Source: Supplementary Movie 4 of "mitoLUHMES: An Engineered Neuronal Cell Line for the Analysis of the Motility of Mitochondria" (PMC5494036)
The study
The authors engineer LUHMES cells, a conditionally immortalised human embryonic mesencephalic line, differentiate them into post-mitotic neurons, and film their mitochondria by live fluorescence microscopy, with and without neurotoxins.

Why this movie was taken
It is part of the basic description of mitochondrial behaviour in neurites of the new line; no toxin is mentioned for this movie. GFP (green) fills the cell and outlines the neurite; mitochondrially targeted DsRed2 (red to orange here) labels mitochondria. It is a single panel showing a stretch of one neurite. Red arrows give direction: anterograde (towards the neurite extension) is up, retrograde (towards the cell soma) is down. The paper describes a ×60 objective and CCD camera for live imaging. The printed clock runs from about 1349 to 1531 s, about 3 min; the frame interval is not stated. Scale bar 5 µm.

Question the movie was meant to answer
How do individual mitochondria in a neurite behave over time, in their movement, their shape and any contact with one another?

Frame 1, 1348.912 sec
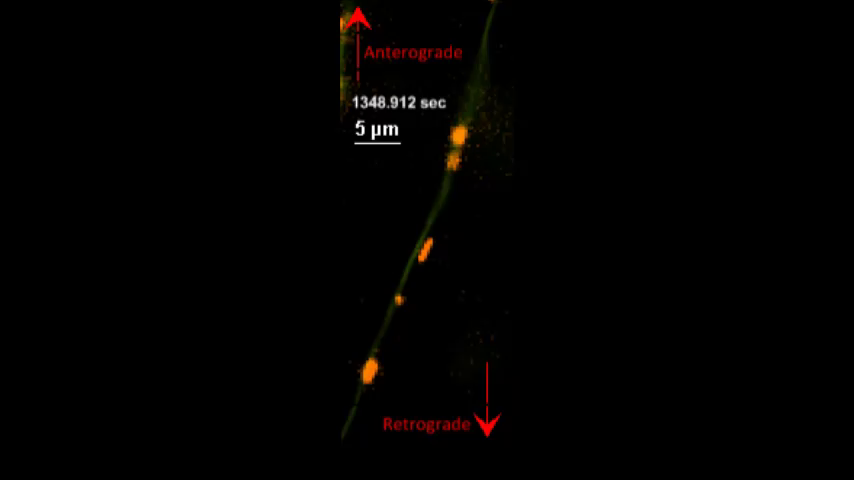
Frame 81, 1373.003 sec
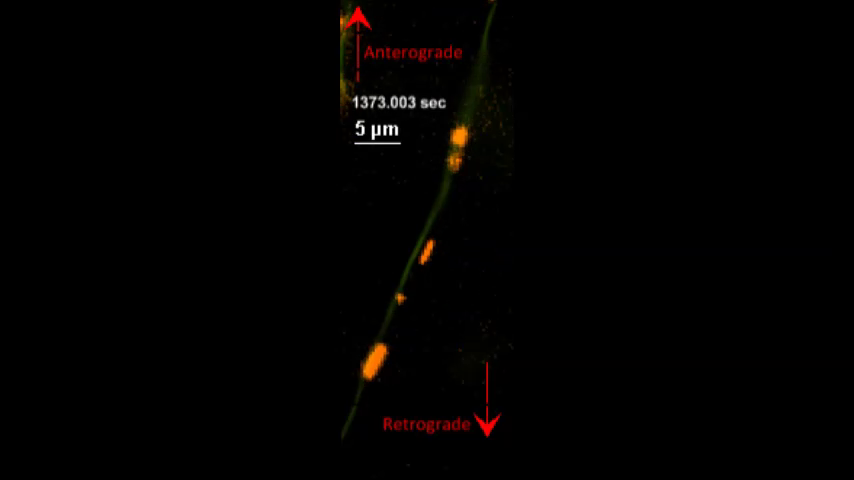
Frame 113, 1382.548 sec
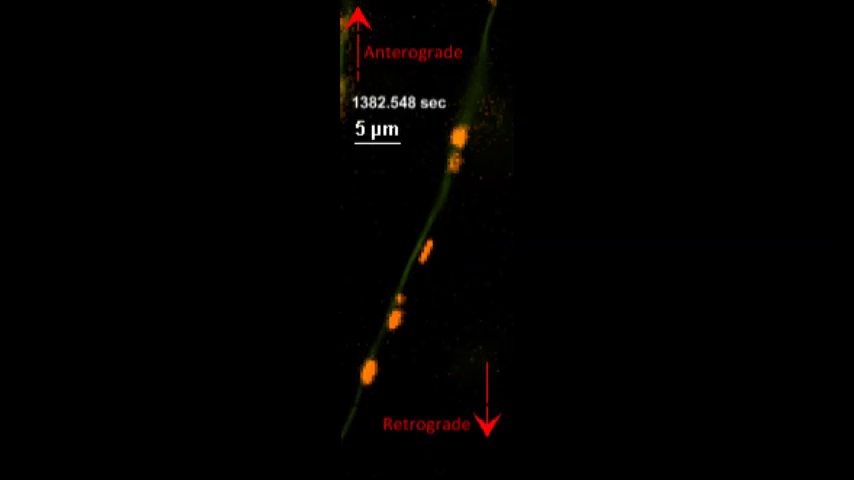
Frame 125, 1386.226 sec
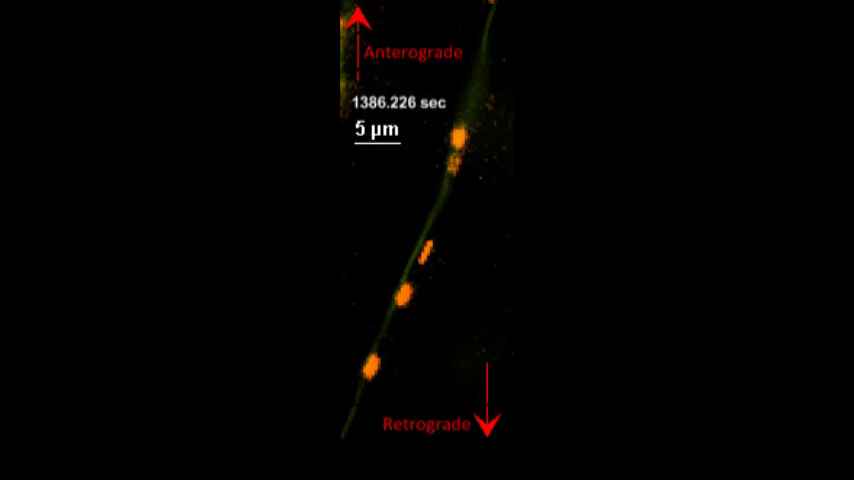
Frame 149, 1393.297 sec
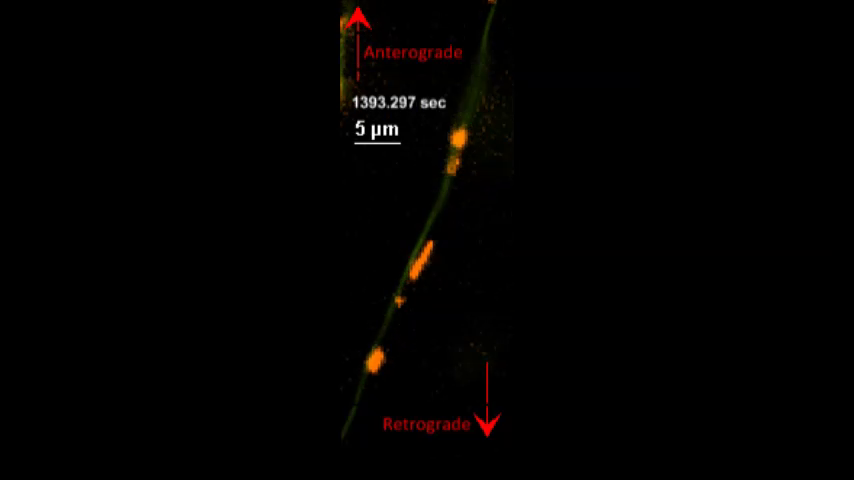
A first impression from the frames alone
Bystander mitochondria slip toward the soma while the traveller is loaded or advancing toward the tip. Seen: the rod hops about 1 µm somaward, untouched, at about 1370 s, while the traveller overlaps the resident. The puncta slips about 0.3-0.5 µm somaward as the traveller and rod move tipward (about 1400-1402 s), stays displaced while they are joined, and regains its site by about 1417 s, after they have parted. Around the same period the distal pair also sits a few tenths of a µm nearer the soma, close to the resolution limit. The resident slips about 0.8 µm somaward after 1426 s, as the leader moves on through the distal pair. Other work: in cells, cargo-bound motors can exert reaction forces on their tracks. Inference: a kinesin load pulling a tethered organelle tipward could push part of the microtubule bundle somaward, along with organelles attached to it. The notes treat most of these as isolated slips. Against it, not all bystanders respond to each event and the events are few, so chance is a real alternative.

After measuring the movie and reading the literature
Parked mitochondria hop both ways near a traveller
In one living neurite, parked mitochondria make small sudden hops, but only 2 of the 8 clear hops toward the cell body came while a passing mitochondrion was running toward the tip, so there is no sign that it steadily kicks them backward, although rare kicks could not be tested.

Mitochondria in neurites are hauled by motors along microtubules, while others sit parked. The first reader saw parked ones slip toward the cell body as a traveller moved toward the tip, and asked whether the traveller's pull kicks the tracks, and whatever is tied to them, backward. Microtubules were not imaged, so that mechanism is untested; the question here is whether the timing supports it.

The slips are real. A straightened kymograph and tracking with about 0.05 µm step noise show the rod jumping 0.96 µm somaward at 1370 s, the punctum stepping 0.4 µm and returning, and the resident slipping 0.7 µm at 1427-1431 s.

The pattern is not. Of 13 clear hops by four bystanders, 2 somaward and 2 tipward fall during traveller runs; 6 somaward and 3 tipward fall outside them (P = 0.83 for an excess). The traveller drags the resident tipward; it recoils, then moves 1.6 µm tipward, untouched, while the traveller still advances. Its one-image jump of 1.0 µm at 1438 s comes when the traveller is still and the rod is running somaward, the wrong sign for a reaction force. The punctum lies between rod and traveller yet does not share the rod's hop.

Pooled bystander velocity does not oppose traveller velocity (r = -0.06, P = 0.20), though a steady reverse motion of 3% of traveller speed would be detected. Two things speak for the first reader: the rod alone gives P = 0.07, and its hop shares one image with the traveller's departure. The first rests on that single hop (P = 0.35 without it). Moreover, the hop count cannot exclude rare slips: even six added hops were almost never detected.

Movie 6, one more neurite with eight parked mitochondria, gives pooled r = -0.04 (P = 0.28) and 6 somaward and 6 tipward hops during runs, 27 and 27 otherwise. Three of its eight objects lean toward the claim and two lean against. The other four movies were opened but not tested.

The best account is ordinary: in these two neurites parked mitochondria hop both ways, and touching ones are pulled and recoil. Which motors or tethers act is inferred. The green outline looks like a still image and cannot report neurite motion.

The source passages read do not mention the slips, and the figures opened do not show them. Oscillating pauses and local wiggling of axonal mitochondria are already described. What is left as new is a small negative count, of low interest.

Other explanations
1. Reaction force on the microtubule bundle (first reader). For: 2 of 8 somaward hops fall in runs, one (rod, 1370 s) exactly at a departure; the punctum's displaced period roughly matches the rod being carried. Against: 2 tipward hops also fall in runs; the resident goes +1.6 µm tipward during advance; its -1.0 µm jump accompanies a somaward mover; the punctum between does not join the rod; null pooled correlation in two movies. Steady coupling disfavoured; sparse coupling untested. Probability 0.08.

2. Contact or fusion pulling explains part. For: resident and rod dragged tipward in overlap, then recoil. Against: cannot explain the untouched rod hop or punctum slip. Part of the best explanation, not a separate whole.

3. Stage drift, focus or neurite movement. Against: slips are not shared; the neighbour cell's edge moves at most about 0.06 µm. The GFP outline cannot exclude neurite motion, as it appears to be a still image (first/last half correlation above 0.995; Methods describe one GFP frame for the analysed films). Probability 0.05.

4. Display thresholding, dimming or overlap. The apparent punctum shift at 1380-1383 s is overlap and was dropped. Small-body shifts of 0.2-0.5 µm may be partly dimming; the rod, resident and punctum steps are not. Probability as main cause 0.07.

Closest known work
Nearest: PMC5084152 (passages read) defines a 'dynamic pause' of axonal mitochondria, oscillating without net displacement. Same: small two-way motion of mitochondria that are not running. Differs: no test against passing cargo.
PMC6579510 (passages read), zebrafish axons: notes local wiggling of stationary mitochondria (citing earlier work) and that travellers pause more near stationary ones. Differs: follows the traveller, not the bystander.
PMC3823856 (passages read): docked mitochondria as markers of bulk microtubule movement. Differs: slow forward movement during growth.
PMC13015778 (search summary only): organelles co-migrating with moving microtubules.
Kulić et al. 2008 on microtubule movement in organelle transport: recalled only, not found by search.
Left as new: only a small negative count in LUHMES neurites of bystander hops against traveller runs.

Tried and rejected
- First Movie 6 traveller track stalled at about 62 µm; discarded and redone.
- Lateral GFP position as a drift check: rejected, GFP looks like a still image.
- Punctum at 1380-1383 s and distal step at 1390.9 s: removed as overlap or outlier. The small distal body at 1431-1434 s was also removed from the hop count, during passage.
- Large distal body left out of the main hop count because of its noise; with it, runs hold 3 somaward and 3 tipward, other times 7 and 3, P 0.96.
- Traveller position after 1485 s excluded; short gaps were interpolated from the kymograph, so its velocity there is approximate.
- Rod retrograde edge has one bad point at 1438.06 s; not used.
- Hop-count test as proof of absence: rejected, too little power.

